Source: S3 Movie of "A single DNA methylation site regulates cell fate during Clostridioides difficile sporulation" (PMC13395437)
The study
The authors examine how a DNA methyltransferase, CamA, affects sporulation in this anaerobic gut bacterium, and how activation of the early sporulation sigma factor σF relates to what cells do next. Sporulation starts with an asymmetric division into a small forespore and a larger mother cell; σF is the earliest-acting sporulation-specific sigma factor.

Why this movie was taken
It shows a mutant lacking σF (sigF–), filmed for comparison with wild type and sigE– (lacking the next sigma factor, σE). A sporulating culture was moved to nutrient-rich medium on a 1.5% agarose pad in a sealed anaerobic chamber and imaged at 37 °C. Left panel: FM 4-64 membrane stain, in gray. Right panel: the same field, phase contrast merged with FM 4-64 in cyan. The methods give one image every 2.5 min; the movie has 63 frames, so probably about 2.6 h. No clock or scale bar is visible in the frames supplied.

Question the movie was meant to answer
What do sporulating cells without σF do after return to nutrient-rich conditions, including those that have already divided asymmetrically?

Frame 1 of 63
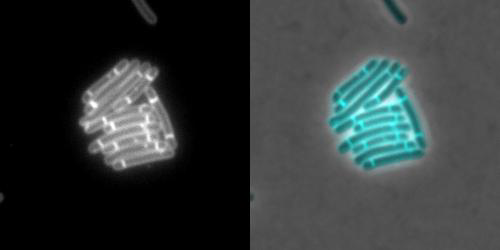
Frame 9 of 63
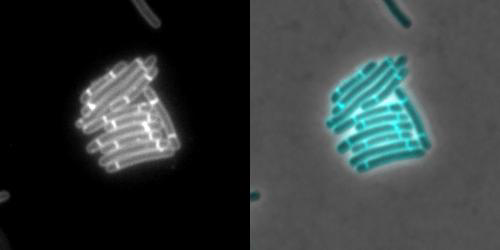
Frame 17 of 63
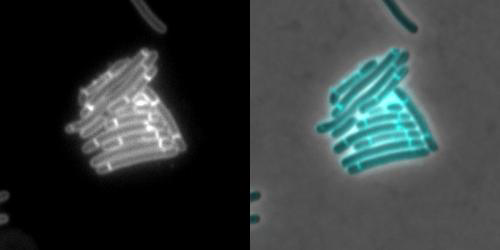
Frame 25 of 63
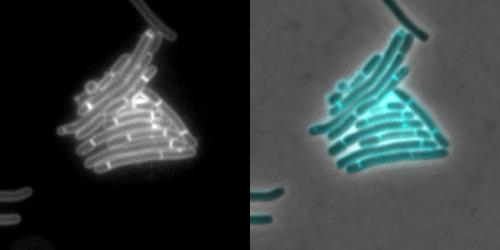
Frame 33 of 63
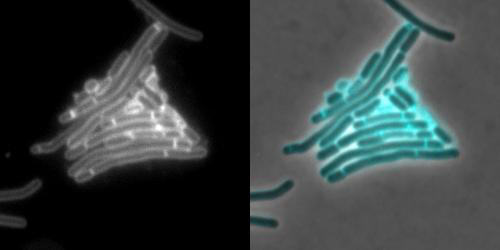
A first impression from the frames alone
Centers of two-septum cells fail to grow and then lyse one by one, while both small end compartments survive. About five of seven apparent two-septum rods lose the phase-dark cytoplasm between their septa at about 30, 50, 72, 75 and 88 min. No lengthening of these centers is visible first, while one-septum mother cells beside them in the same medium elongate. Fate therefore seems to follow how many septa a cell built, not σF loss or medium alone. Known from other work: in C. difficile sigF mutants DNA stains strongly in small compartments and diffusely in the mother cell. Inference: a center without a chromosome cannot renew its envelope, and the staggered times may reflect how long inherited protein lasts.

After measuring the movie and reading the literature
Middles of double-septum cells stall, usually burst
When starved gut bacteria lacking the first spore switch were fed again, none of eight cells that had walled off both ends lengthened its larger middle by more than a few pixels, and most of those middles burst or collapsed while small ends regrew.

The test that would settle the cause, a DNA label in these cells, does not exist in the movies. What follows on fate is seen; what follows on cause is inferred.

C. difficile cells that lack σF can still wall off a small end compartment, and some do so at both poles. The paper says such mutants resume growth when fed. Compartment by compartment, the answer is more divided.

Across the two sigF- movies I found eight clear two-septum cells. None of the eight middles lengthened substantially (at most about 6 px), while two measured one-septum mothers doubled, 50 to 97 and 54 to 101 px. In the main movie five of six middles were lost, at about 30, 50, 72, 75 and 88 min. The phase signal shows a clear jump in three of these five; two rest on images. In the second movie one of two middles lost its darkness by frame 56 and the other shrank and collapsed without a phase jump. All six ends that I measured grew, for example 15 to 29 and 11 to 19 px. The paper's figure marks one of these double-septum cells as "resumes growth", which holds for its ends only.

In one cell the failure can be watched: as an end swings aside, the middle bulges out at that septum as a sphere that becomes a ghost. In sigE- movies two clear bipolar middles also stalled, with no abrupt burst, although one faded late and the other was measured only to frame 30. Stalling and bursting therefore may be separate steps.

I infer that the middle stalls because most DNA sits in the ends. Published images of disporic sigF and sigE cells show bright DNA there, but also diffuse DNA in the mother cell (PMC3789829). I infer more weakly that regrowing ends help break the middle open; running out of inherited protein is the main rival.

Several results speak against a strict septum-number rule. One cell with a possible second septum grew 49 to 76 px. One clear middle persisted to the end. A one-strong-septum cell in the second movie grew little. One sigE- compartment with a single polar septum burst.

The observation is confirmed and repeats in one of one other sigF- movie. The source paper does not report it. Disporic cells are known; what is left as new is the fate of their middles after feeding, which ten open-access searches did not find. Older B. subtilis work could not be read.

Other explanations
(1) Protein run-down alone (the first reader's reason for staggered times), 0.3. For: staggered timing; late phase drift in S5. Against: two equally stalled sigE- middles show no abrupt loss (S5 to frame 63 measured; S6 by eye).
(2) The middle keeps DNA but is held or poisoned in the programme, 0.2. Not excludable without DNA; two measured one-septum sigF- mothers regrow, which counts against it, while S4's slow top cell counts for it.
(3) Cells damaged before feeding, 0.1. A, B and D were pale at the start (58-61), but E, F and G were dark (32-40) and were lost too.
(4) Crowding, squeezing or light damage, 0.1. S4 repeats in a three-cell cluster, and dark neighbours grow in the same light; but the sigE- lysis at frames 41-42 coincided with contact by another cell.
(5) Focus, display or splice artefact, below 0.03.
The rivals can act together, so these values need not sum to one with the main explanation.

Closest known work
Nearest opened: PMC3789829. Same: C. difficile sigF and sigE mutants form abortive disporic cells; DNA strong in forespore(s), diffuse in mother cell; small round cells in sigF. Differs: static images, no return to nutrients, no fate by compartment. What is left as new is the fate after feeding: middles stall and mostly are lost, ends regrow.
PMC3738446 (opened): sigF and sigE arrest at asymmetric division (95% and 92% of sporulating cells with intense forespore DNA stain); disporic sigE cells frequent; static.
PMC13395437 (source, opened): regrowth of sigF- after feeding, no middle loss reported.
PMC3789822, PMC8510167: search hits only, not opened.
From memory, untested: B. subtilis work on DNA-poor mother cells in disporic sigE mutants, and on commitment after nutrient return (cited as ref 22), may already contain this.

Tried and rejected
Strict rule that septum number sets fate: rejected as stated, because C (possible second septum) grew 49 to 76 px, B persisted, S4's top cell barely grew and did not lyse, and a sigE- compartment with one polar septum lysed. 'Both ends always survive': not provable for every cell. I first read F's sphere as its end compartment; the frames show it bulging from the middle. Artefacts of focus, bleaching and splicing rejected. Phase measurement failed to show the loss in F, G and S4's middle cell, which rest on images. Ten searches found no paper on the fate of disporic middles after feeding.

